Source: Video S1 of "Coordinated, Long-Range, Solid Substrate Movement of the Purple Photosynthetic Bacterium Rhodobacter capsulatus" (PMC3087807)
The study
The authors examine how the purple photosynthetic bacterium Rhodobacter capsulatus behaves in the narrow space between agar medium and glass, using whole-plate photographs, labelled cells, mutants and microscopy.

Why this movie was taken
It is the close-up, single-cell part of the study. The strain is bKSDF, a flaA deletion mutant that makes no flagellum. Cells were stab-inoculated into agar in a glass-bottom dish and kept for 24 hours at 30°C under white light; the edge of confluent growth in the glass-agar space was then imaged at room temperature. Single grey panel: differential interference contrast, 100x oil immersion, no fluorescent marker. One image every 0.25 s; the caption says 460 of 600 frames are shown, covering 115 s of a 150 s recording. No clock or scale bar is visible in the two frames supplied. Black bands at top and bottom are not part of the image. The whole field is displaced between the first and last frames, so judge positions relative to neighbouring cells.

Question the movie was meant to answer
Do cells without a flagellum change position in this space, and if so which cells, in what manner and how fast?

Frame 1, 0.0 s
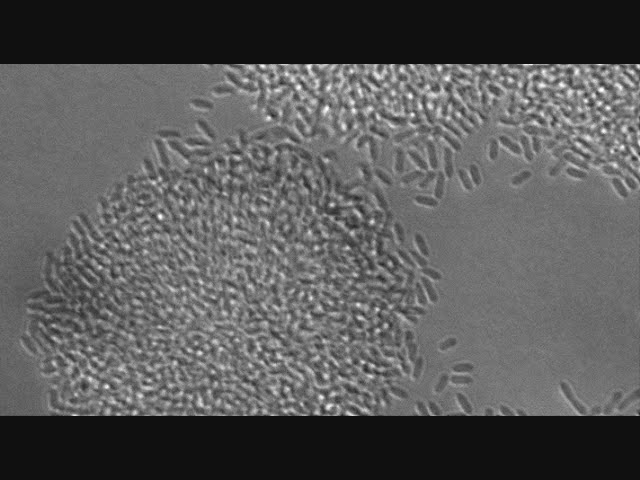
These rod-shaped cells of Rhodobacter capsulatus are spreading in a thin, wet space between agar and glass, and they must do so without swimming, because deleting flaA removes the flagellin that builds the flagellum. Other routes remain possible: in other bacteria, type IV pili extend, grip a surface and retract to drag the cell, some species glide without appendages, and growing colonies push their margins outward passively. Liquid flow or Brownian jostling could also shift cells. The timescale helps separate these, since growth and division typically take an hour or more and should add little in 115 s. Active movement should make individual cells travel differently from their neighbours, whereas flow or stage drift should carry nearby cells together.

At the start, the population forms two dense masses joined by looser cells, next to a cell-free area. The mass interiors are so crowded that cell outlines merge, probably because cells overlap in layers or stand tilted. At the margins, rods lie flat in a single layer, many side by side in small rafts, and a few sit apart from any neighbour. Those separated cells could have moved out on their own or been carried there; one still image cannot tell. They and the margin cells, free of crowding, are the ones to follow.

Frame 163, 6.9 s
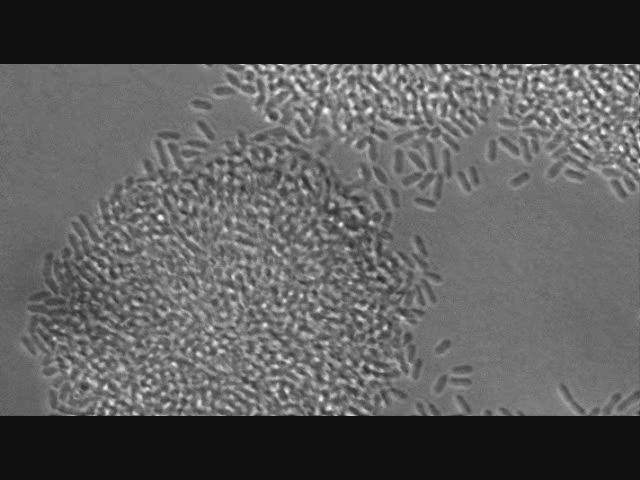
Some cells now move on their own: several margin cells shift or pivot while close neighbours barely move, which neither growth nor shared flow explains well. The clearest mover is a rod on the edge of the larger mass, facing the cell-free area. It slides along the margin toward the other mass by about one and a half body lengths in a little over 4 s, roughly 0.7 µm/s if the cell is 2 µm long, and then nearly stops beside another rod. On the opposite shoulder of the same mass, a rod splayed away from its neighbour swings by about 25° between about 3.5 and 4.7 s, with the end beneath the flat rod above staying nearly fixed, until the two lie almost parallel. An isolated rod off the first edge turns and shifts slightly, and one in the small raft near the junction turns a little steeper. Other separated cells stay almost still, so having free space is not enough.

A burst followed by a pause fits intermittent pulling, such as type IV pilus retraction, but no pili are visible, and pushing by crowded neighbours remains possible. Brownian jostling could explain the small turns more easily than the long slide. The mass interior also changes texture, suggesting rearrangement, though a focus shift could contribute.

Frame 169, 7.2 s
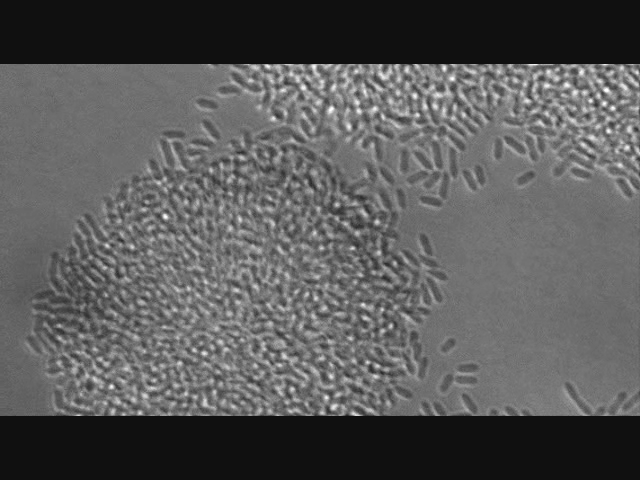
One fan rod changes its pose in this third of a second, while nearly everything else shifts together. On the larger mass's margin, the rod just below the fan's outermost cell turns flatter by about 20° and sits about a fifth of a body length farther out, and the fan cells around it hardly change. Isolated rods, margin rafts and both dense masses make one abrupt common step of about a quarter of a cell length, almost certainly the dish or stage jumping, not motility. A turn this large in a single step, together with the jump, suggests that frames are missing here, so its speed cannot be given. A short pilus pull could have turned the rod, as could a nudge from its crowded neighbours. The separated cells keep their positions through the jump, so they are probably held against agar or glass rather than floating freely, though a jump of the stage alone would test that only weakly.

The texture inside the larger mass changes in that same step, too suddenly for packed cells to have rearranged throughout, so a focus change is the likelier cause. This weakens the earlier suggestion of rearrangement inside the mass. The slide along the margin still stands, because it was judged against neighbouring cells.

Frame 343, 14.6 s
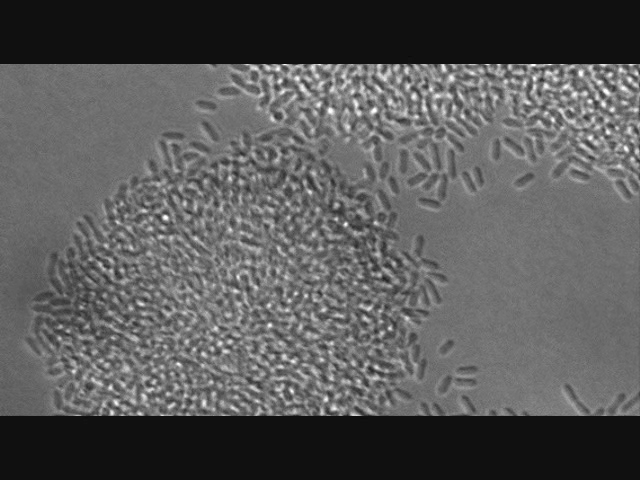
Two neighbouring rods now move in step while the cells around them hold still. At the junction of the masses, the rod that slid earlier advances again toward the smaller mass by most of a body length, mainly between about 12 and 14 s. The rod that had been beside it hardly moves. The one ahead of it turns by about 60° as the mover draws level, starting just after 12 s, and then edges toward the smaller mass as well. The first rod has therefore gone through burst, pause and burst. Turning of the second cell just as the first one arrives suggests that contact pushes or steers it, although each cell could also be pulling for itself. In other bacteria, pilus retraction reaches about 1 µm/s, ample for this speed.

Farther along that margin, the outermost rod of the small fan swings by about 30° between about 8 and 9 s, one end swinging toward the mass while the other stays nearly fixed, as if anchored there. Pulling on one end could do this, as could a nudge from the fan.

The isolated rods share only the field's slight drift, arguing against flow. Outlines inside the mass change gradually, but focus may contribute.

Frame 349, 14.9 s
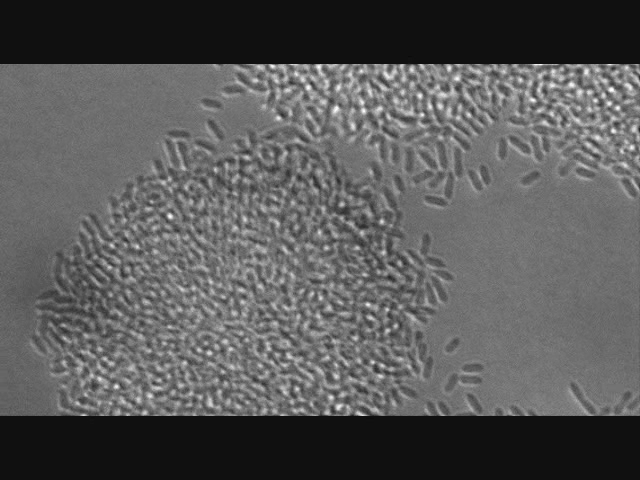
At the junction of the two masses, one rod of the bridging group has apparently advanced lengthwise toward the smaller mass by most of a body length and now lies side by side with the rod that was ahead of it. The bridge cells on either side keep their places once the whole-field jump is subtracted, so the move belongs to that cell. The terminal fan and isolated rods hardly change.

If this rod is about 2 µm long, covering that distance in one or two 0.25 s steps would need several µm/s, faster than the roughly 1 µm/s of pilus retraction in other bacteria. As the movie shows only 460 of 600 frames, and the field and focus jump at the same moment, frames were probably cut here. The displacement therefore supports individual movement, but its speed is unreliable. The altered texture throughout the larger mass may combine refocusing with real rearrangement during the missing time.

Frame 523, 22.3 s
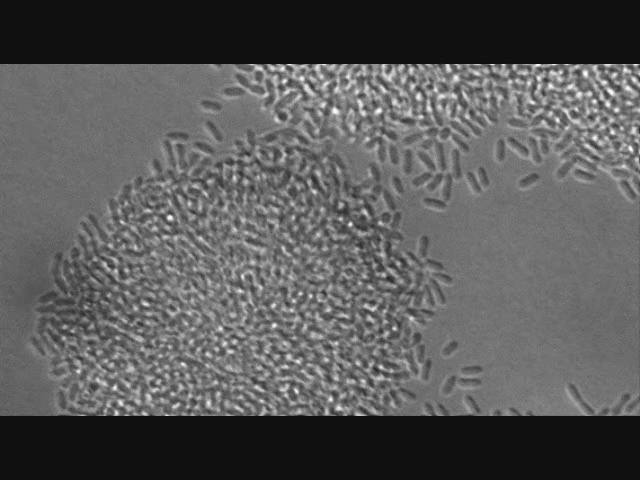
Margin cells are mostly in a quiet phase: over about 7 s no rod repeats the long slides at the junction, and the bridging rods, the terminal fan and the isolated cells keep their spacing apart from a small shared drift. Movement is therefore episodic, and free space or contact with neighbours is not enough to set a cell going.

The clearest change is on the larger mass's margin near the junction, where a round, cell-width outline becomes distinct from about 18.6 s and persists. It is probably a rod seen end-on, perhaps one that has tipped upright. In *Pseudomonas*, type IV pili can hold cells upright, but crowding could also tilt a rod, and refocusing could reveal one already standing.

On the shoulder near the isolated rods, one of a side-by-side pair appears to pivot slightly, opening a V. Inside the mass, outlines sharpen and shift broadly, so focus cannot be separated from rearrangement there.

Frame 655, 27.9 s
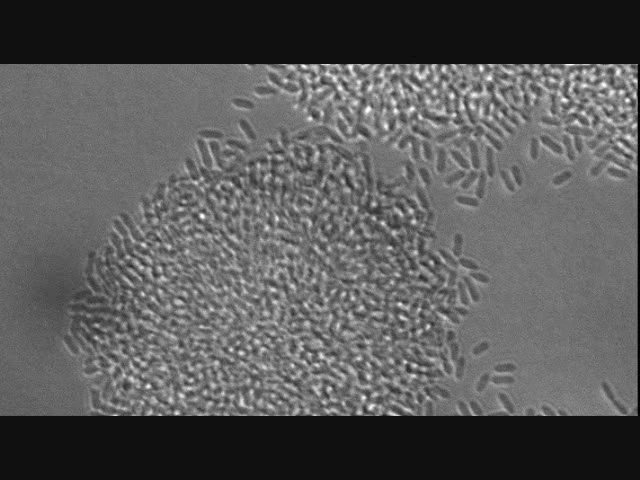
Most margin cells are still resting, so movement remains limited to a few cells at a time. The terminal fan and most bridging rods keep their arrangement through two whole-field jumps.

Three small changes stand out, all judged against neighbours. Just off the larger mass's junction edge, a rod now sits about half a body length closer to the smaller mass and the rod beside it. One small isolated rod lies flatter than before, and on the far shoulder the V-shaped pair looks more nearly parallel again. The first two are already present by 23.2 s, after the first jump, then change little until 27 s. Recording may have been cut there, so no speed can be given. Brief pilus pulls could explain them, but jostling could produce the turns.

The round, apparently end-on cell is no longer distinct after that same jump. It may have lain down or moved, but the accompanying change in texture makes refocusing equally plausible, weakening the upright-tipping idea.

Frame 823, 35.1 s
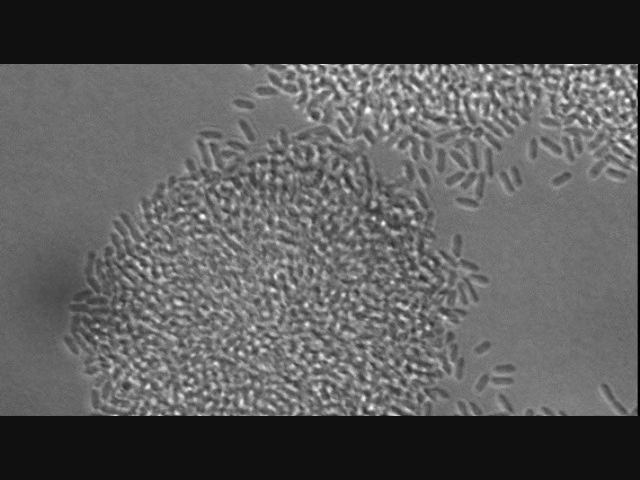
The margin cells stay in their quiet phase: for another 7 s no rod makes a clear slide of its own. The bridging rods, terminal fan and isolated cells keep their arrangement, with only slight shifts and turns too small to separate from jostling or whole-field drift. The rod that had moved nearer the junction also stays put, so it has probably gripped the surface again or lost its drive. If pili are responsible, most cells are not producing effective pulls at any one moment.

Inside the larger mass, outlines become coarser and more aligned from about 31.5 s, probably through focus. Near its lower-left edge lies a dark, cell-width spot, which has been there since the start and keeps nearly the same contrast, so no cell has just tipped upright there. It may be a rod that stands on end throughout, or some other fixed structure.

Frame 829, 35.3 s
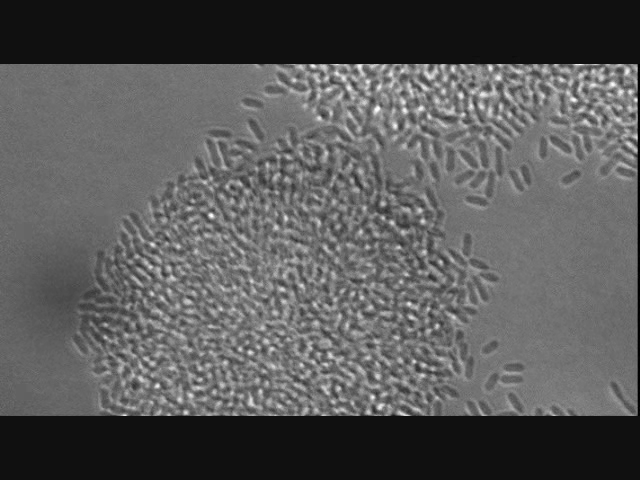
One bridge rod at the junction moves slightly on its own in this short step. The margin rods, terminal fan and isolated cells shift together by nearly half a cell length and keep their angles, so the dish or stage has jumped again. Against those neighbours, the bridge rod lies about a quarter of its length nearer the smaller mass and roughly 10° steeper. That is small, but clearly more than the neighbouring cells differ from one another. It is the rod that had already shifted toward the smaller mass, so it probably made another short step, by a pull or a push. If frames were cut here, as seems likely at earlier jumps, it has no measurable speed, and the margin cells rested for longer than the clock suggests, which would fit brief bursts separated by long pauses.

Outlines inside the larger mass change again with the jump, so refocusing remains the likely main cause, possibly with rearrangement during a cut. The dark, cell-width spot near the lower-left edge survives that change in place. This makes a real, lasting structure there, perhaps a rod standing on end, more plausible, but does not show that a cell tipped upright.

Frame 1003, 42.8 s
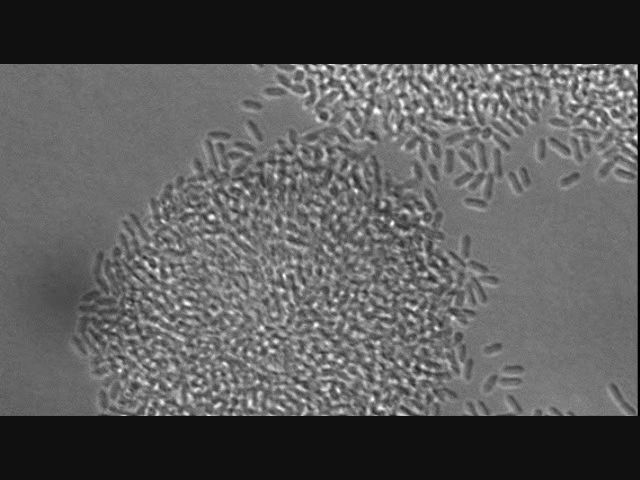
Most margin cells stay at rest, but late in the interval a junction rod probably moves. Until 41.4 s, a rod at the tip of the larger mass extends into the narrow space toward the smaller mass. Within less than half a second that place is nearly clear, with a dark, cell-width spot beside it. The field does not jump then, and the bridging rods and mass interior change far less, so neither a cut nor refocusing explains the loss well. The rod may have slid away or tipped on end, as a pilus pull or a push from the crowd could cause, but its path is not visible.

Round outlines also become distinct among the bridging rods and on the larger mass's flank as texture changes throughout. The flank outline has appeared before, late in earlier stretches, and faded at field jumps, so slow focus drift is the simpler explanation than cells tipping upright.

The small isolated rod near the parallel pair lies flatter again and has shifted slightly, a change jostling could produce. The terminal fan holds its arrangement. The lower-left dark spot stays in place, slightly fainter at the end.

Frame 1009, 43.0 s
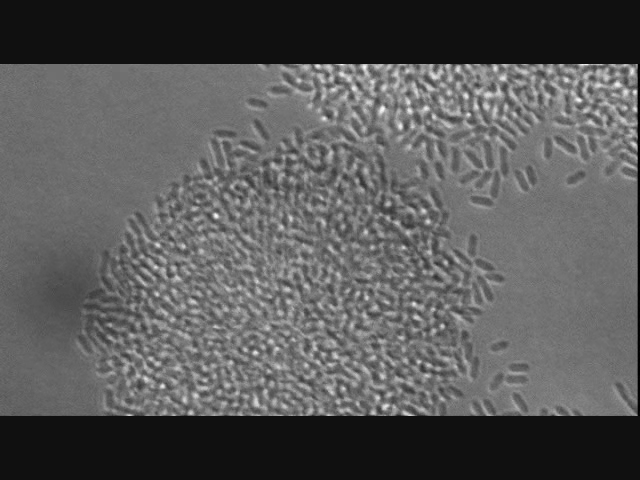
No rod clearly moves on its own in this fraction of a second. The terminal fan, isolated rods and bridging rods shift together by roughly a quarter of a cell length in one step while keeping their spacing, so this is another dish or stage jump, perhaps with frames cut, and not motility.

The step does help with the previous question. The round outlines on the larger mass's flank and among the bridging rods fade or lose their rims together, while the flat rods around them keep their places. Many cells are unlikely to lie down at once, so these outlines were probably upright or tilted cells, or cell ends, seen at a different focus. The space at the junction, in contrast, stays nearly clear through the refocusing, with dark, now less spot-like material still beside it. That strengthens the view that a rod really left this space, without showing whether a pilus pull or a push moved it. Coarser lines inside the larger mass probably reflect focus too.

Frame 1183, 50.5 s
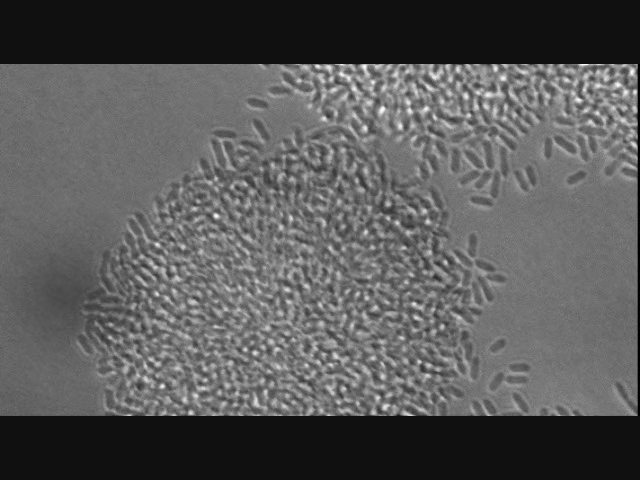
Most margin cells stay at rest, but a few rods beside the gap at the junction rearrange. The bridge rod that had been creeping toward the smaller mass moves again from about 46 s, first sideways against its neighbour and then up along it, by a little over a third of a body length in all. A flat outline is clearer along the opposite edge of the gap. The gap itself stays open, supporting the earlier loss of a rod there. Short pilus pulls could close cells up like this, but so could pushing or jostling.

The small isolated rod near the parallel pair has tilted steeper again, by about 20°, with almost no net travel. This back-and-forth turning suits Brownian jostling of a loosely attached cell better than directed pulling. The terminal fan keeps its arrangement.

The dark spot near the larger mass's lower-left edge stays in the same place, which suggests a lasting structure, perhaps an upright rod. A similar spot sharpens at the smaller mass's edge.

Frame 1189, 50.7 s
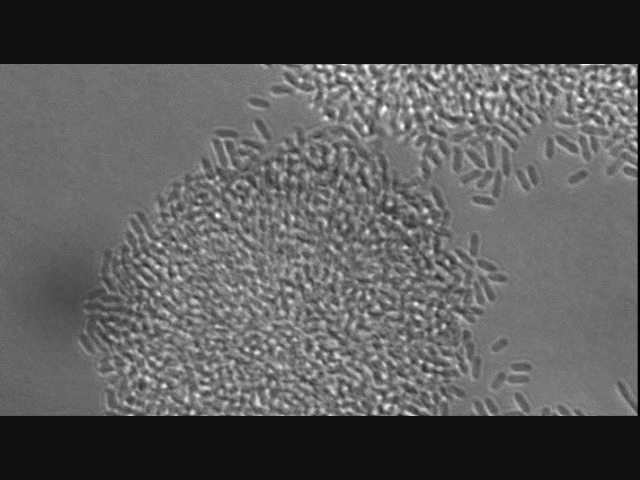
Two rods at the top of the bridging group change pose in this step, while the rest of the margin only shares a small common shift. The rod that had been closing up on its neighbour now lies flatter by about 10°, with its upper end drawn in against the rod ahead, so that the two lie nearly side by side. Its centre moves little, about an eighth of a body length, but the cells around it keep their places. The terminal fan and isolated cells shift together by less than a tenth of a cell length and keep their angles, so this is another small dish or stage jump, and frames were probably cut. The rearrangement that began before the jump has therefore continued through it, perhaps by contact between the two cells or short pulls; its speed is unknown. The gap at the junction stays open.

Outlines change throughout the larger mass in the same step, again favouring refocusing over mass-wide rearrangement. The flat outline along the gap's edge fades with it, so its earlier appearance was probably focus rather than a cell settling there. The dark spot at the smaller mass's edge also loses contrast, while the one near the larger mass's lower-left edge persists, keeping an upright rod there plausible but unproven.

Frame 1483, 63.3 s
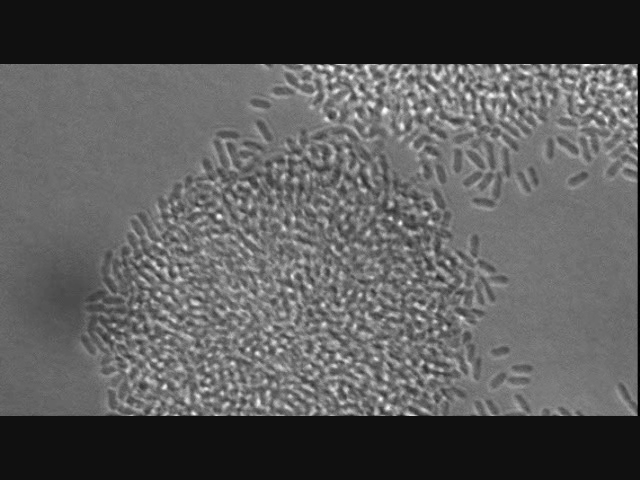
Two bridge rods on the smaller mass's side of the junction appear to change places. From 50.7 to about 52.5 s, the rod that had been creeping upward moves a further half body length toward the smaller mass, turning flatter, and leaves clear space behind it. The rod it moved against then swings upright by about 54 s. From about 56 s that rod slides out the opposite way, toward the larger mass, by a little over one body length, into the vacated space, and it stays there to 63.3 s. Most of this slide is seen without interruption, at about 0.6 body lengths per second between 57.0 and 58.3 s. For a roughly 2 µm rod this is about 1.2 µm/s, near the speed of pilus retraction in other bacteria, although release from crowded neighbours could also have pushed it out. The rods beyond it hold still, so flow does not explain it. Earlier junction moves went toward the smaller mass, so cells show no common direction.

The small isolated rod also makes its largest move, sliding and turning steeper by about half its length between about 55 and 59 s, and returning by 63 s in a much flatter pose. Such an out-and-back path suits jostling of a briefly loosened cell, or opposed pulls. The terminal fan and other isolated cells mostly rest, and the lower-left dark spot persists.

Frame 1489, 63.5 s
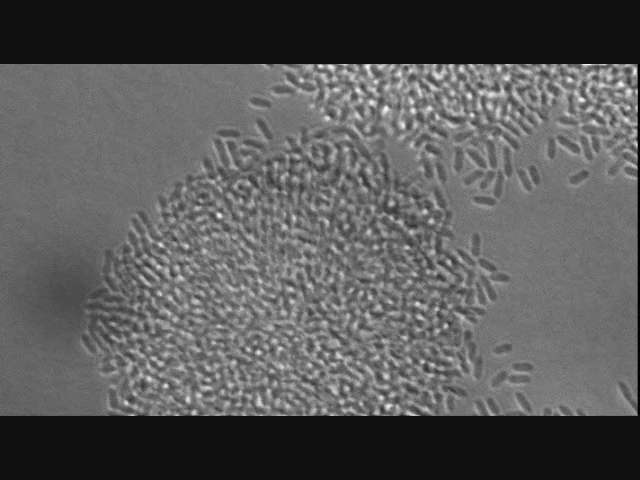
No rod clearly moves on its own in this fraction of a second. The terminal fan, bridging rods and most isolated cells step together by a small fraction of a cell length and keep their angles, which again points to a dish or stage jump, perhaps with frames cut. The small isolated rod shifts slightly more than the pair beside it, but too little to separate from jostling. The flat rod at the lower end of the bridging group holds its new place, so its earlier slide was followed by a stop that has lasted at least several seconds, as expected if it has regripped the surface or lost its drive.

The dark spot at the smaller mass's edge and a round outline on the larger mass's flank lose distinctness together, as texture changes throughout the mass. Refocusing explains this better than upright rods lying down at once, so their fading is not evidence of cells tipping. The spot near the larger mass's lower-left edge stays clear.

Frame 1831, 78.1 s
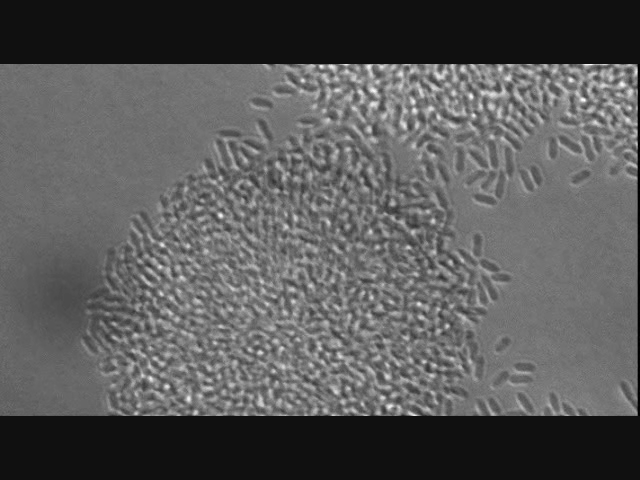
A few margin cells move again while most rest, still away from any shared direction. Where the two masses nearly touch, on the side away from the junction gap, a flat rod slides out of the crowded contact zone into clear space. Its tip shows from about 76 s, and by 78.1 s its whole length is exposed, while the isolated cells nearby keep their spacing. No jump interrupts this stretch, so the emergence is a real, gradual slide at roughly a fifth to a third of a body length per second. It moves along its own long axis, which pilus pulling or pressure from the crowd behind it could both produce.

Among the loose cells at the field's lower edge, another rod comes into view at about 67–68 s and stays, while adjacent rods hardly shift, so it probably slid in from just outside the view.

The small isolated rod swings steep again by about 71 s and stays there with little travel, still suiting jostling. The terminal fan and junction gap persist. Long outlines inside the larger mass near the junction become distinct by 78.1 s; refocusing may reveal them, though local realignment is possible.

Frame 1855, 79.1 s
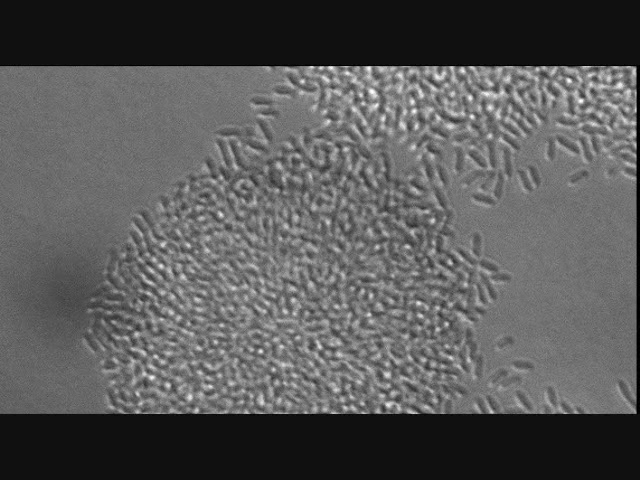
The rod that had emerged between the masses keeps sliding outward, and several other loose cells change by their own amounts. Before the field jumps at about 79.0 s, the emerged rod travels about a third of a body length in some 0.6 s, about half a length per second or roughly 1 µm/s for a 2 µm cell, leaving the contact zone behind it. After the jump, a rod lies another one and a half body lengths farther out, between two isolated cells that keep their places. The simplest reading is that the same cell carried on to join them, although that last part was not recorded and frames were probably cut. Free travel with open space on both sides argues against continued pushing from the crowd, so a pull, or momentum-free drift along a wet film, becomes more likely, but neither is visible.

Near the far shoulder, the lower rod of the parallel pair has left its partner across the same jump, pivoting and shifting by roughly half a body length to lie alongside another neighbour. No speed can be given for it. The small isolated rod is flatter again, which jostling could produce.

The terminal fan stays put. The long outlines near the junction fade with refocusing, weakening the idea of local realignment.

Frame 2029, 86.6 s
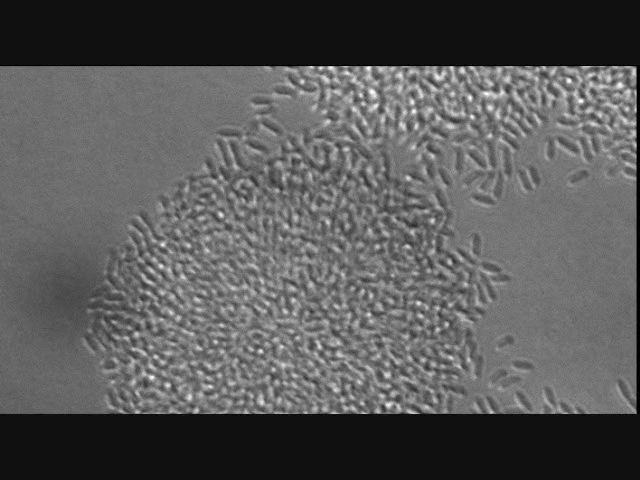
Two neighbouring cells probably rearrange together while most of the margin rests. In the loose chain of rods linking the masses on the side opposite the fan, one rod keeps a steep angle until about 82.9 s, then by 84.1 s has swung about 25° to a clearly flatter one. Its centre moves only about a third of a body length, away from the larger mass, and it then holds that pose. Around the same time, a rod just beyond it shifts slightly and looks shorter, perhaps tilting, while the flat rod above stays put.

No field jump interrupts this, so the swing really took about a second. A quick swing that then holds suits a pull or release better than the back-and-forth turning of jostled cells. Movement of two neighbours suggests that they push each other or are linked, possibly by pili, although one swing could still be chance jostling.

At the lower edge of the junction gap, another rod turns from steep to shallow between about 85 and 86 s, its outer end brightening as if it also tilted. The gap above it stays open. The fan and the isolated cells, including the small one, stay almost unchanged.

